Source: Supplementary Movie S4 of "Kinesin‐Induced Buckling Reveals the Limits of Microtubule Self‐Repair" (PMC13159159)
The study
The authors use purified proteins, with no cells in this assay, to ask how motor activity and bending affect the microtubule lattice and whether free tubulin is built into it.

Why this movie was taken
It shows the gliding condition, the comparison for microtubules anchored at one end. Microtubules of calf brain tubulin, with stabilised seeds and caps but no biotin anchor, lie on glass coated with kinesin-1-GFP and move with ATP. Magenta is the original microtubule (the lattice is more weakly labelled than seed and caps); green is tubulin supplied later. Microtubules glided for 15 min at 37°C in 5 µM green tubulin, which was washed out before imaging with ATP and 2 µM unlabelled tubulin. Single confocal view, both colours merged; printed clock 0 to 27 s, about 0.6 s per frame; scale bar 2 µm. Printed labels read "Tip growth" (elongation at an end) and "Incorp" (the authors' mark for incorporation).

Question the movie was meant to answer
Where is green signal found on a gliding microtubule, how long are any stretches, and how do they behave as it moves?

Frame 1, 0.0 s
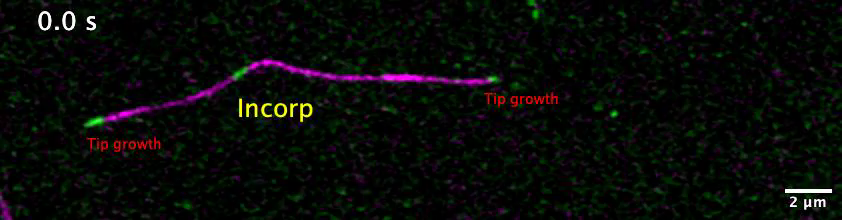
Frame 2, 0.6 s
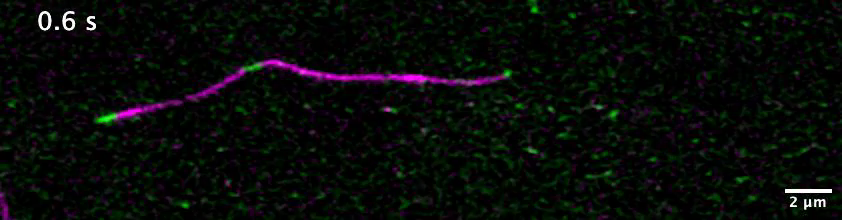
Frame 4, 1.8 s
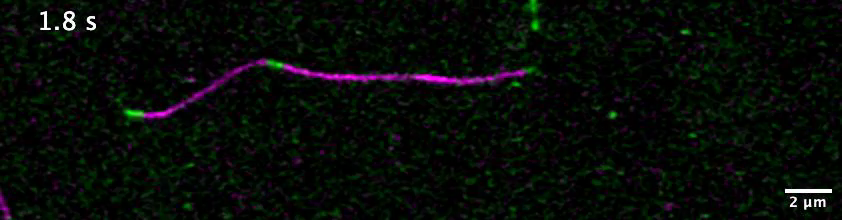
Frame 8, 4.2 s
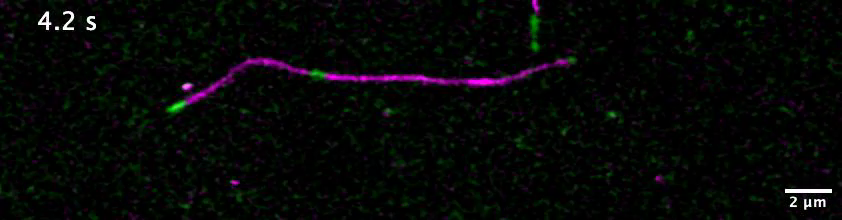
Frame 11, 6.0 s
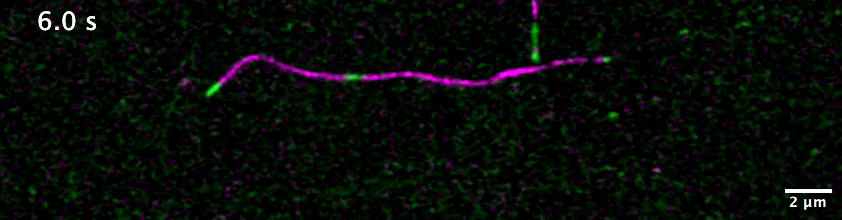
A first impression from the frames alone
The patch looks dimmer in late tubulin than the tail extension although its original signal is also nearly gone. Seen in frames: the trailing extension is usually brighter and fuller than the shaft patch (for example frames 1, 8, 31, 46), although the two have similar lengths. The notes report that original signal in the patch falls almost as low as in the purely new tail. Inference: if the wall were fully replaced, late signal per length should match the tail. A shortfall in both labels would suggest a wall that is still partly open, or was later filled by the unlabelled tubulin now present, which is invisible. That would be a repair site caught incomplete, not a full replacement. Focus, a different labelled fraction, or extra material on the tail could give the same look.

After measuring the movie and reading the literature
Repair patch is dimmer than one fresh tip
In one gliding microtubule a newly filled stretch has about two thirds of the new-tubulin signal of the tail grown on the same filament and almost none of the old signal, but the one other all-new tip in view is no brighter, so the shortfall does not show an unfinished wall.

Two tests that would decide the matter cannot be run on this file: measuring many fresh tips in raw images, and electron microscopy of such sites. What follows rests on one patch, one tail and one neighbouring tip.

The first reader saw that the new-tubulin stretch in the shaft is dimmer than the tail grown on the same filament, although its original signal is nearly gone. The pixels bear this out. After straightening, the stretch carries 0.68 of the tail's green per length and is dimmer in 30 of 30 clean frames and 44 of 45 in all. Lengths (0.72 and 0.75 um) and blur match, the ratio has no trend over 27 s, and it survives the fade at 7.8-9.6 s. Clipping touches only the tail and would hide part of the gap. Original signal in the stretch is 9% of the flanks, the same as the floor in the new tail; lattice dimmed to 29% is still measured in this movie. Taken at face value the fractions sum to about 0.78.

The step to an open or invisibly filled wall needs the tail to be a typical full wall. The only other all-green tip in view does not support that. As a whole it is dimmer than the patch in 10 of 10 frames (0.57 of the tail), and its magenta-free inner stretch has 0.56-0.68 of the tail's green. Several things count against leaning on it: it is a single tip, it has a central dip with some magenta, its best window is below the patch in only 5 of 10 frames, and it may itself be an incomplete sheet. In Movie S6 the marked stretch is also somewhat dimmer than its tip (median 0.89, below 1 in 71 of 85 frames), though both are clipped. I therefore put ordinary variation between new segments at about 50% and a truly incomplete wall at about 25%. The cause is inferred, not shown.

The paper already uses this ratio: Methods 4.19 divides stretch by tip intensity, assuming 13 protofilaments, and Figure S7e shows gliding stretches up to about 87%. It also reports the magenta dip (Figure S4). In Figure 3e a gliding stretch peaks above its tip. PMC5576077 states that plus-end extensions are usually much brighter than filled gaps, and PMC7280784 describes partial repair.

What is left is a caution for this one filament: one tip is a weak standard for counting protofilaments.

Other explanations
1. Incomplete wall, about 9 of 13 protofilaments (about 25%). For: stable 0.68 and original signal at floor; S6 median 0.89. Against: the neighbour's magenta-free stretch is no brighter. No structural evidence; lasting 27 s does not exclude missing protofilaments.
2. Remainder filled by the 2 uM unlabelled tubulin (about 8%). For: added after washout, invisible. Against: no sign of it during the movie; cannot be seen either way.
3. Tail over-bright from extra protofilaments, a folded sheet or stuck tubulin (about 12%). For: brighter than the patch in 44/45 frames and than the neighbour in 10/10. Against: its width is ordinary.
4. Artefact of clipping, bleaching, focus or processing (about 5%). Against: same frames and width, no trend, ratio kept in the fade, clipping acts the other way. The authors smooth and subtract background, so sums are not raw.
5. Severed or annealed joint rather than wall repair (about the patch's origin; can coexist with the others; untested). For: magenta gone; lattice behind dimmer than ahead in 30/30 frames, 774 against 993. Against: similar steps elsewhere without green, no bright cap at the patch.

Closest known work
Nearest: PMC13159159 (source, opened): same ratio and reference, read as protofilaments replaced.
PMC5576077 (opened in passages): two-colour reporter assay; green plus-end extensions 'typically much brighter than most gap-filled sites'. Same qualitative finding; stabilised microtubules, no motors.
PMC7280784 (opened in passages): complete and partial repair of gaps over 1 um with tubulin alone or CLASP; 25% lower intensity at curled ends thought to miss protofilaments. Differs: Taxol microtubules, no gliding, partial repair defined by discontinuous green.
PMC7611741 (opened in passages): motors cause incorporation; original signal drops at some repair sites, not always.
PMC13345139, PMC13229199: seen in search lists only.
Left as new: only the two-colour balance at this one site (green 0.68, magenta at floor) and the note that one neighbouring tip is equally dim.

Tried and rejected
Leading extension as a standard: too short. Clipping, fade, blur and time trend as causes: rejected. Neighbour frames 9, 42, 43 set aside because the segment ran beyond the tip. The first neighbour measure was repeated with alignment to its end: the low whole-tip mean is partly due to the central dip, and the best window matches the patch rather than falling below it. S6 not used as a measured deficit because of saturation; S5 tip identity uncertain. Magenta not used for absolute wall counts: seed and caps (40% label) are less than 3.3 times the 12% lattice.

